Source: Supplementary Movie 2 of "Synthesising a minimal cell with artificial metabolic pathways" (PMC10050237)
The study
The authors build cell-like giant vesicles without any living material. Two enzymes, glucose oxidase and horseradish peroxidase, use glucose and oxygen to drive polymerisation of aniline on the vesicle membrane; the authors test how this chemistry affects the vesicles.

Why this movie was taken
It tests vesicles with a two-component membrane, the surfactant AOT plus cholesterol (9:1 molar ratio), while more cholesterol is supplied. The vesicles sit in a solution with aniline, both enzymes and 100 mM sucrose. The sucrose was also present when the vesicles were made, and no fructose-driven swelling step is used here. From time 0 a micropipette injects 100 mM glucose with AOT micelles and mixed SDBS (another surfactant) + cholesterol micelles towards the target vesicle. Phase contrast light microscopy, single grey panel, no fluorescent marker; 40x objective, about 25 °C. The clock at upper left gives seconds since injection began and runs from 0 to 70 s. Scale bar 10 µm.

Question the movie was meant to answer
What happens to the size and shape of an AOT + cholesterol vesicle, and when, while glucose and membrane molecules are supplied?

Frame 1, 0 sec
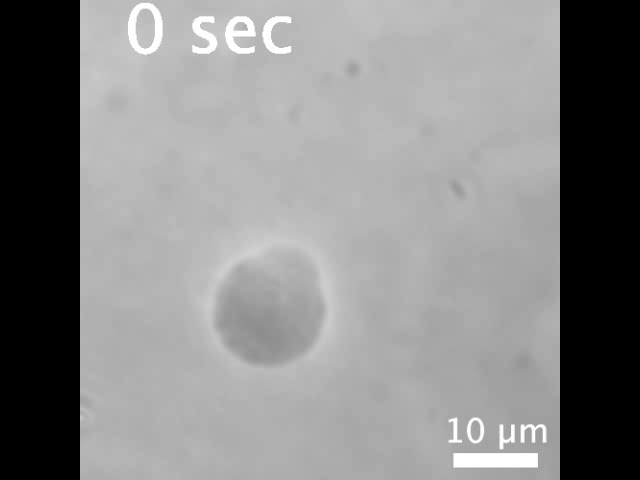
This vesicle is a lifeless model cell: a closed membrane of the anionic surfactant AOT with about one cholesterol per nine AOT, enclosing a sucrose solution. Outside wait aniline and two enzymes, but their fuel is missing. Once glucose arrives, glucose oxidase should use it with oxygen to make hydrogen peroxide, and horseradish peroxidase should use the peroxide to oxidise aniline, which polymerises on the sulfonate-rich AOT surface. The micelles injected with the glucose bring more AOT and cholesterol. In related AOT vesicles coupled to this polymerisation, fed micelles make plain AOT vesicles grow, while cholesterol, by changing the membrane's preferred curvature, lets them also divide (PMC9224789). Whether this vesicle swells or changes shape depends on how much water enters to match any new area, so the movie tests area against volume.

At the start of injection the vesicle is single, about 13 by 15 µm, with a continuous edge and an interior darker than the medium, probably because its contents are optically denser. It is not a perfect sphere: a broad, low bulge with a shallow notch at its shoulder rises from one side. This may be a shallow bulge or a rounder bud seen partly end-on, half hidden by the body; either way the membrane probably already has more area than its volume needs. A second vesicle overlapping or attached there could look similar. Phase contrast cannot show whether polymer is forming.

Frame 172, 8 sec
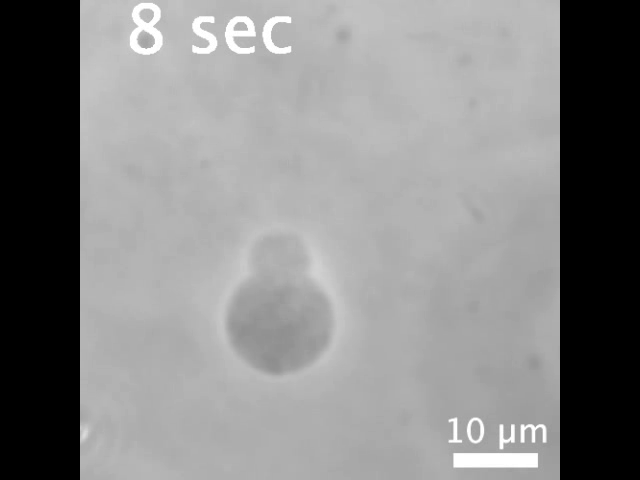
The vesicle now shows a pear shape: a larger sphere about 12.5 µm wide carrying an outward bud about 7 µm wide. The bud is already about 7 µm wide by 1–2 s and hardly widens afterwards. What changes is its distance from the body's centre, which rises from about 5.5 to 7.3 µm by 3.5 s and then holds, while the bud swings round the body. Constant width with growing separation is what a ready-made bud turning into side view would give, so much of this apparent budding is probably rotation. The body narrows by only about 3%, so the vesicle is not swelling.

The membrane has more area than its volume needs, but how much was there before injection is uncertain. AOT and cholesterol entering from micelles could add area, and insertion mainly into the outer leaflet would favour outward curvature; osmotic water loss could also contribute.

The joint is still broad, with no pinched neck visible, so this is not division. The bud's paler interior fits a shorter optical path, and the smooth joint favours one connected vesicle, though an attached second one is not excluded.

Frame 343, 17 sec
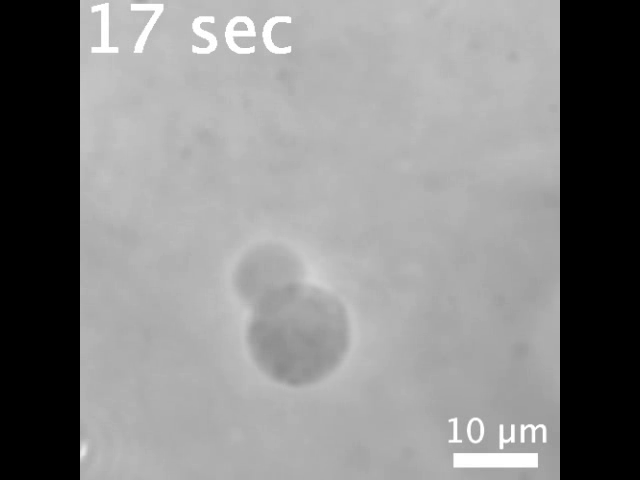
The vesicle is moving from a pear toward two nearly complete spheres, probably joined by a narrow neck. From 8 to about 13 s the bud sinks slightly into the body's outline, their centres closing from about 7.3 to 6.4 µm, which is probably a tilt in depth as the pair keeps swinging round. From about 15 s the notches deepen, the centres part again to about 7.4 µm, and the main body's rim becomes visible as an arc across the base of the bud, where the two lobes overlap along the line of sight. The bud widens from about 7 to just over 8 µm while the body shrinks from about 12.5 to 12 µm. These sizes fit some contents passing into the bud through an open neck, with little net change in volume, although turning of the pair also alters the apparent widths.

Continued uptake of AOT and cholesterol, especially into the outer leaflet, would favour this shape: in other giant vesicles, outward spontaneous curvature produces dumbbells with a closed neck (PMC7021675). Overlap hides the neck itself, so separation cannot be claimed. The smooth joint that favoured one connected vesicle is now lost, leaving an attached second vesicle harder to exclude.

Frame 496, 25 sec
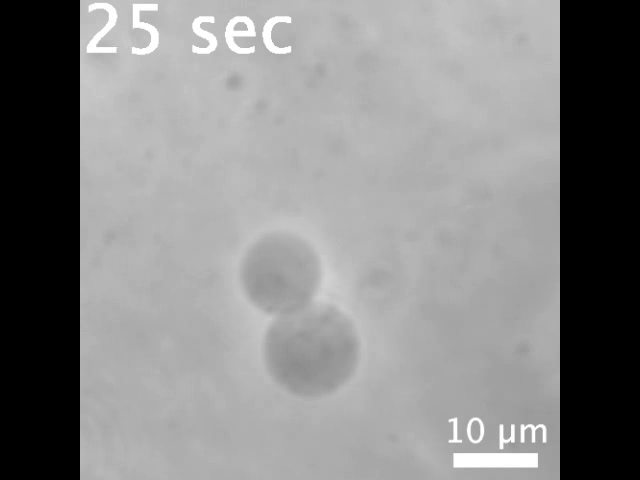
The vesicle is evening out its two lobes, probably by passing contents from the larger into the smaller through an open neck. The bud widens from about 8.5 to 9.5 µm while the main body shrinks from about 12 to 11.3 µm, mostly before 23 s. Treated as spheres, they keep nearly the same total volume. That reciprocal change, and the bud darkening as its optical path lengthens, favour one connected vesicle and weaken the attached-vesicle alternative raised earlier. It also argues against large osmotic swelling or shrinkage.

Tension alone would normally empty the smaller sphere into the larger, so another force must act. Added AOT and cholesterol probably supply it: at fixed volume, two spheres need more membrane as they become equal, though the few-percent gain here is near measurement error.

The lobes now overlap much less, through neck narrowing, tilting into the image plane, or both. They still touch, so division has not been shown.

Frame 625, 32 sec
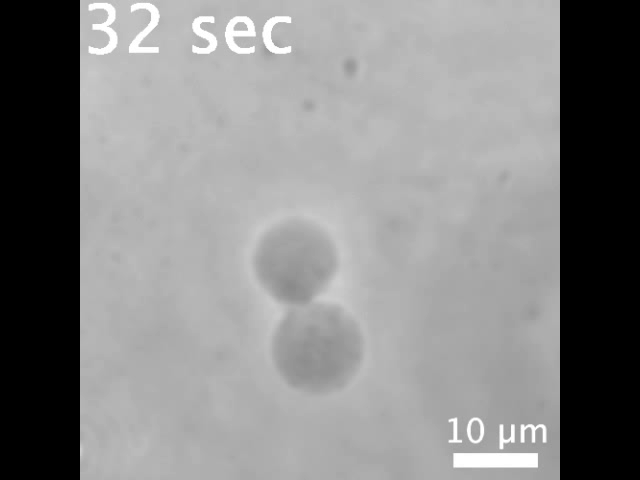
The vesicle is settling into two almost equal spheres that meet at a very small contact. The bud widens only slightly, from about 9.7 to 9.9 µm, while the main body narrows from about 11.3 to 10.9 µm. Treated as spheres, the pair keeps its volume within about 3%. The body seems to lose slightly more than the bud gains, so some contents may be going where neither outline shows them, but that difference is near the measurement error. The summed surface area shows no measurable gain, so membrane uptake over these seconds remains an inference.

Two equal spheres are the most membrane a two-sphere shape can hold at a given volume, and this pair is now within about 1% of that limit. Further AOT and cholesterol uptake without swelling would therefore need another bud.

The lobes' overlap disappears, mostly by 30 s, and their centres now lie about one summed radius apart, so they look just tangent. Neck constriction would do this, but so would a tilt of under 20° into the image plane. From about 30 s a small rounded cap roughly 3 µm wide shows at the bud's base, and from about 31 s a patch there darkens. A fine neck should not add optical path, so this is more likely a small third membrane body overlapping the bud. Whether the neck is open is unknown, and the lobes have not separated.

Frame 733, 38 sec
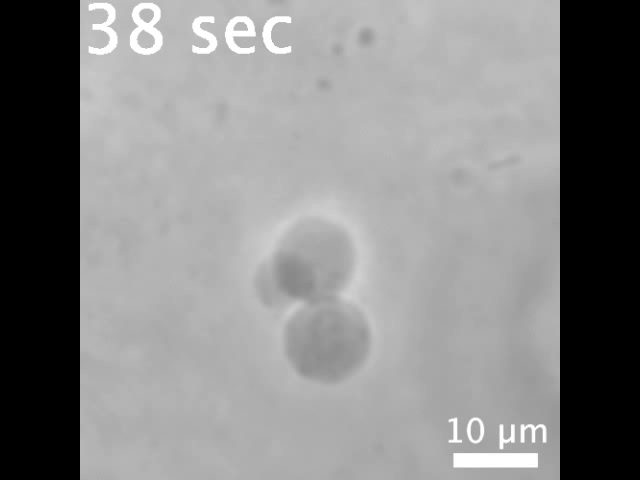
The vesicle is probably growing a third outward lobe, turning the pair into a three-sphere cluster. The dark patch near the upper lobe's base widens from about 4 to over 5 µm by 35 s and shifts toward the side; between 37 and 38 s a pale lobe about 6.5–7 µm wide projects beyond the edge. The patch is where the two overlap and optical paths add, so the sudden emergence is mostly turning, not one second of growth. The lower lobe's brief blur fits movement in depth.

The older lobes narrow to about 9.7 and 10.3 µm, and the third lobe holds about what they have lost. Treated as spheres, all three keep nearly the pair's earlier volume but have roughly 12% more membrane. That fits continued AOT and cholesterol uptake without net swelling: two near-equal spheres had no room for more membrane at this volume, whereas a third sphere provides it. Some of the lobe may have been hidden earlier, so the gain need not all belong to these seconds. A separate vesicle passing behind or in front is not excluded, but it would not explain why the pair shrinks.

All lobes still touch or overlap, so division is not shown.

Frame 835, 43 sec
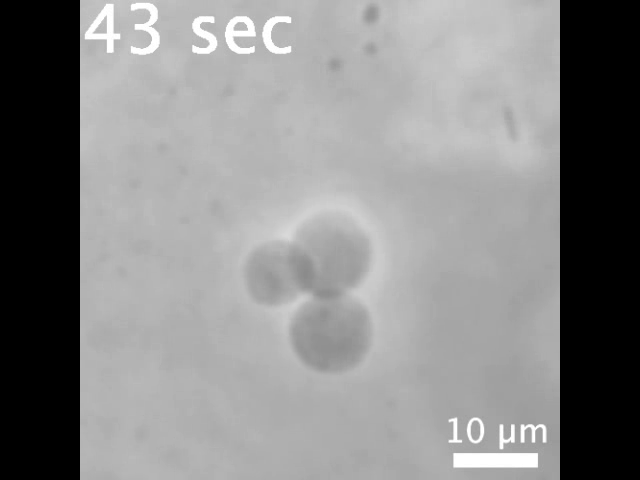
The vesicle is filling its third lobe at the expense of the older two, much as the first bud filled earlier. The third lobe widens gradually from about 7 to 8 µm and darkens as its optical path lengthens. The lower lobe narrows from about 10.3 to 9.7 µm, while the upper lobe, nearer 9.6 µm, hardly changes beyond measurement error. Treated as spheres, the three keep nearly the same total volume. This trade favours one vesicle with open, unresolved necks and weakens the separate-vesicle alternative. Because the lower lobe loses most, contents probably reach the third lobe through the upper one, though the actual connections are hidden.

Evening out the lobes at fixed volume needs only about 1–2% more membrane here, too little to measure, so continued AOT and cholesterol uptake remains an inference. The third lobe's overlap with the upper one shrinks, mainly because it is turning outward into side view. All three stay clustered, so division is not shown.

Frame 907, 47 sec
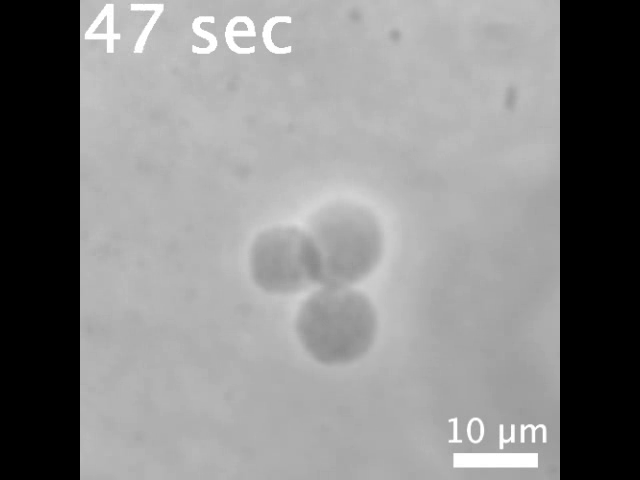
The vesicle keeps moving contents from its lower lobe into its third, only a little more slowly than before. The lower lobe narrows from about 9.7 to 9.4 µm, losing roughly 15 µm³ per second where it lost about 20 over the previous five seconds, and the third lobe widens from about 7.8 to 8.2 µm, gaining about the same. The upper lobe shows no clear change. Treated as spheres, the three keep the same total volume within error, so the loss and gain match and there are still no signs of net swelling or shrinkage. The mild slowing would fit a weakening drive toward equal lobes or greater resistance in narrow necks, which remain unresolved.

The third lobe turns slightly farther out from the upper one and away from the lower, its centre now more than one summed radius from the lower lobe's. That favours a connection through the upper lobe, though their overlap hides any neck. The third lobe also ends slightly squared rather than round, perhaps because its membrane is slack and easily deformed. No lobe detaches.

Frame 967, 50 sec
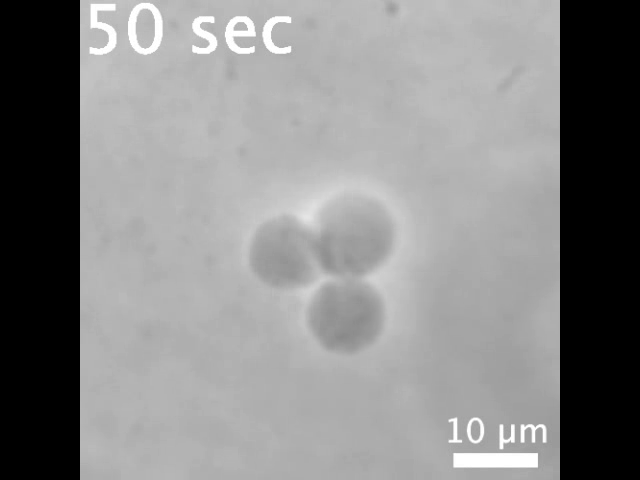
The vesicle keeps moving contents into its third lobe at about the same pace. The third lobe widens across its free side from about 8.3 to 8.8 µm while the lower lobe narrows from about 9.4 to 9.1 µm; the upper lobe, lying between them, stays near 9.8 µm. The lower lobe loses and the third gains roughly 17 µm³ per second, and the summed volume is unchanged within error, which again fits flow through the upper lobe without net swelling. The membrane gain this needs is about 1%, too small to measure, so uptake of AOT and cholesterol remains inferred.

The third lobe loses its squared end by about 48 s and becomes a blunt pear tapering toward the upper lobe. Its membrane is thus still easily deformed, as in a slack vesicle, although turning could contribute. The dark overlap between these lobes fades as they tilt apart, leaving a grey bridge that may be a broad neck or residual overlap. The lower lobe meets the upper one only at a small contact. No lobe has detached.

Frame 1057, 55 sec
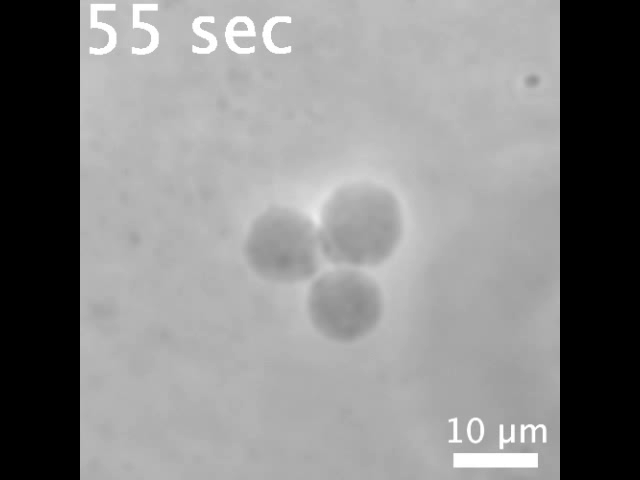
The vesicle keeps shifting contents out of its lower lobe, now past the point of evenness. The lower lobe narrows from about 9.1 to 8.7 µm, while the third widens from about 8.7 to 9.0 µm and the upper stays near 9.7 µm. Treated as spheres, they keep their total volume within error. The lower lobe is now the smallest, so a simple drive toward equal lobes, which I inferred earlier, no longer explains the flow. Uneven membrane supply or tension between lobes could, as could separate water loss from the lower lobe. Summed area shows no measurable gain, so new AOT and cholesterol uptake is not evident here.

The third lobe turns outward until it looks just tangent to the upper one, leaving a small dark contact. The grey bridge at 50 s was therefore largely overlap rather than a broad neck. The lower lobe shows a thin pale gap from the upper one; a fine tether could still cross it, so separation is possible but unproven.

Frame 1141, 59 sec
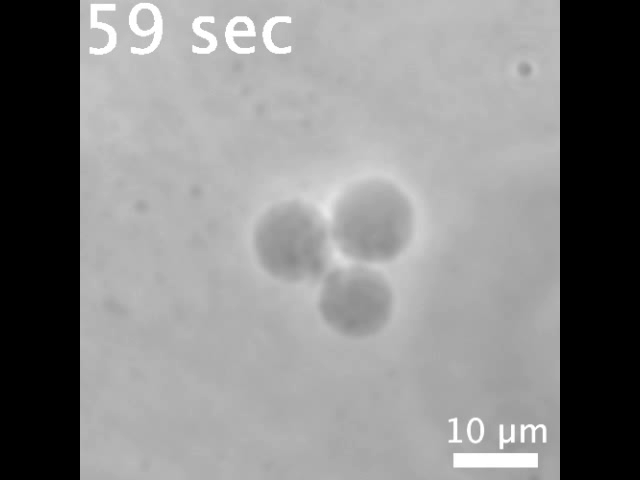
The vesicle has probably reached the last stage of dividing, with three lobes that now look like separate spheres held close together. The third and upper lobes lose their small dark contact gradually, mainly after about 57 s, and a pale gap replaces it as their centres move from about 9.6 to 10 µm apart. The lower lobe keeps its thin gap from the upper one.

The transfer of contents has also stalled. The upper and lower lobes stay near 9.7 and 8.7 µm, and the third changes within error at roughly 9 µm. That would fit necks closing or breaking, though balanced pressures could also stop flow through open ones.

Detachment is still not proven: the phase halo could hide a fine tether, and the lobes drift together, although shared flow would also carry free vesicles. A small grey projection lies between the third and lower lobes, perhaps a membrane remnant or a tether. If it is a tether, my route through the upper lobe is less certain.

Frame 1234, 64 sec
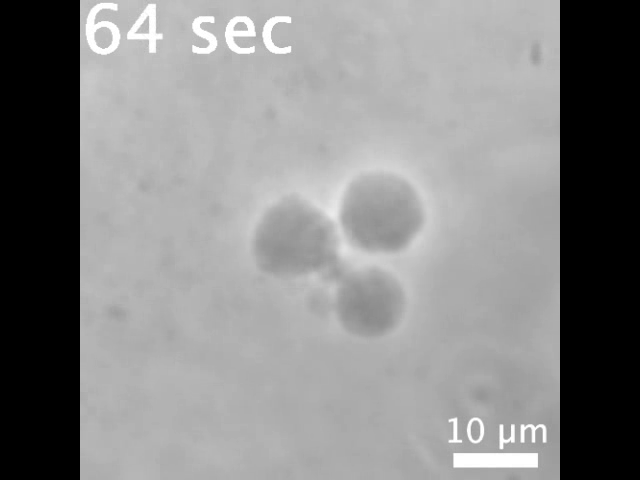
The vesicle's lower lobe is losing volume again after the stall, and its third lobe may be taking it up. The lower lobe shrinks from about 8.6 to 8.2 µm, mostly in the last 2–3 s, while the third grows from about 9.2 to 9.6 µm. The upper lobe stays near 9.8 µm, and total volume holds within error. An irregular, beaded grey bridge persists between the changing pair even as their centres move from about 10.5 to nearly 12 µm apart. It could be a tether that carries contents, which would weaken the route through the upper lobe I proposed earlier, or a string of small buds. Some of the lower lobe's loss may also have gone into small vesicles, because bumps now inflate the third lobe's apparent width.

A faint grey link still joins the third and upper lobes until about 60.5 s and is gone by 61 s. The upper lobe's pale gaps from both others then widen with no visible bridge, so it has probably separated.

The third lobe's edge grows bumpy from about 61 s, the first sign of membrane folding out at a smaller scale. The upper lobe looks slightly faceted and the lower one stays smooth. A faint body about 3 µm wide comes into focus beside the lower lobe at 63–64 s. Slack membrane, perhaps from further AOT and cholesterol uptake, could explain the bumps, but summed area shows no measurable gain, and the small body could instead be debris drifting into focus.

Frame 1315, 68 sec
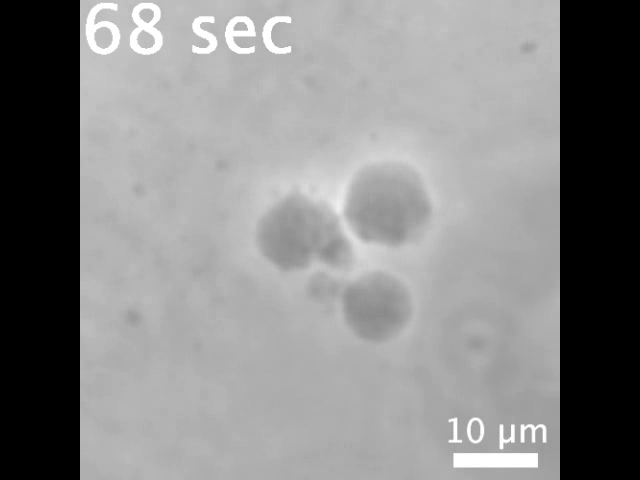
The third lobe is now breaking up into much smaller buds, so its membrane probably has far more area than its volume needs. Its side facing the lower lobe grows knobblier from about 65 s, and by 68 s it carries overlapping buds roughly 2–4 µm wide. By 67–68 s tiny bumps also line its opposite edge. Small spheres need more membrane per volume, and three nearly equal large spheres had little room left for more, so continued AOT and cholesterol uptake, especially into the outer leaflet, would favour such buds. SDBS, which probably enters too, could soften the membrane, and water loss could contribute. Their overlap prevents a useful area estimate.

The beaded bridge draws onto the third lobe among these buds, so it was probably at least partly made of them, and a clear gap opens to the lower lobe by about 66–67 s. The lower lobe stays near 8.2 µm, consistent with transfer having ended. The small body beside it persists and gains a tiny neighbour, making drifting debris less likely, though it does not hold a fixed distance from either lobe. The upper lobe remains whole but angular.

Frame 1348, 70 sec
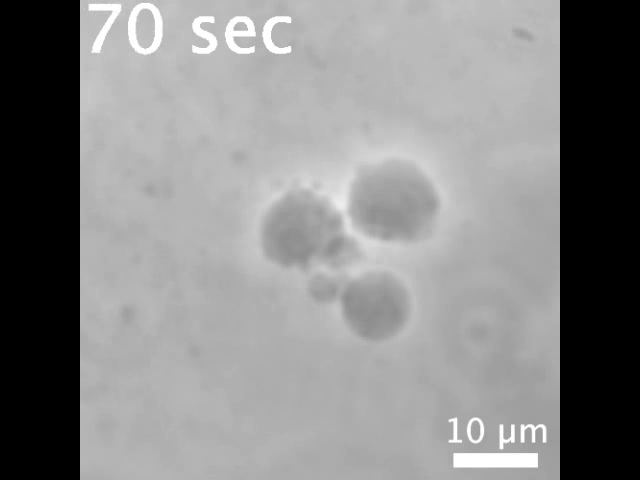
The crumpling and budding of the third lobe now probably extends to the upper lobe, so excess membrane is no longer confined to one part of the cluster. From about 69 s the upper lobe's lower edge becomes scalloped, and by 70 s much of its outline is uneven. The third lobe's interior grows more mottled, consistent with small buds across its surface, and its larger buds spread and pale toward the gap. Uptake of AOT and cholesterol into the outer leaflet remains the likely cause; SDBS softening or water loss could contribute. The lower lobe stays smooth at about 8.1 µm, perhaps because its supply is different. The body beside it now looks like a distinct small vesicle, about 3.5 µm wide.

Treated as spheres, the three large lobes hold roughly the starting volume, within about 6%, but have more membrane, before counting small buds. The gain is nearly 40% if the vesicle started as one body with a broadly joined bud, but only about 20–25% if a nearly complete bud was already there, partly hidden. Either way the added membrane appears as new lobes and buds, without clear net swelling, though unseen tethers may remain.

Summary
The vesicle is a lifeless model cell whose AOT-cholesterol membrane can probably take up surfactant and cholesterol from injected micelles. If membrane area grows faster than volume, the excess favours budding over swelling, especially if it enters the outer leaflet. In related AOT vesicles with this polymerisation, cholesterol is what lets micelle-fed vesicles divide rather than only grow (PMC9224789).

The vesicle began at about 13 by 15 µm with a low bulge. By 4–8 s it was pear-shaped, probably in large part because a bud already about 7 µm wide turned into side view. By 25–32 s it was two nearly equal, touching spheres. The reciprocal size changes suggest contents flowed through an open neck. A third lobe darkened the upper lobe's base from about 31 s, turned into view at 37–38 s, and then filled steadily as the lower lobe shrank. By 59–61 s the three lobes showed pale gaps, apart from a beaded bridge between the third and lower ones. The third lobe's edge grew bumpy from about 61 s and broke into small buds after 65 s; by 70 s the upper lobe was uneven too, while the lower stayed smooth.

Volume stayed roughly constant. Polymerisation, micelle uptake and the necks themselves were not visible.

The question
The movie answers the question partly. The vesicle did not swell measurably: it reshaped from one bulged body (0 s) into a pear (4–8 s), two spheres (25–32 s), three lobes (38–47 s), three apparently separate spheres (59–61 s), and then a cluster with small buds (68–70 s). Treated as spheres, the large lobes ended with roughly the starting volume and about 20–40% more membrane, the lower figure applying if a nearly complete bud was partly hidden at the start.

Complete division is likely for the upper lobe but unproven, since fine tethers could be hidden. In a companion movie of a vesicle without cholesterol, fed AOT and glucose, the vesicle lengthened over about 130 s without dividing. That fits a role for the cholesterol-containing membrane, but the injected mixture differed too. These movies alone cannot separate the effects of glucose chemistry, micelles, SDBS and osmosis.

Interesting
First, each new generation of buds appeared when the existing spheres had no room for more membrane. At a fixed volume, two equal spheres hold the most area two spheres can, and the pair was within about 1% of that limit at 32 s, just as the third lobe appeared. The three lobes then came equally close to their own limit from about 47 s, before the buds of roughly 2–4 µm. This is consistent with steady uptake at fixed volume, though I am only moderately confident, because limits approached this way are insensitive to small differences in size and SDBS or polymer may also have softened the membrane. Measuring area with a membrane dye, and injections lacking SDBS, cholesterol or glucose, would test it.

Second, the lower lobe kept shrinking after becoming the smallest, until about 55 s and again at 61–64 s. In theory, spheres connected within one uniform membrane share a tension and take at most two radii (PMC10784401), yet these lobes had three sizes, so they were probably not at equilibrium, not uniform, or no longer connected. I am confident of the shrinkage but less so of transfer. Bleaching an encapsulated dye in one lobe would show whether it refills from another.

Third, the lower lobe stayed smooth while the other two became uneven. Local micelle exposure or composition may differ, or necks may have closed, isolating it. The contrast is clear in this vesicle, but its reason is uncertain. Fluorescent cholesterol and a tracer in the injected stream, with the pipette moved, would test this.

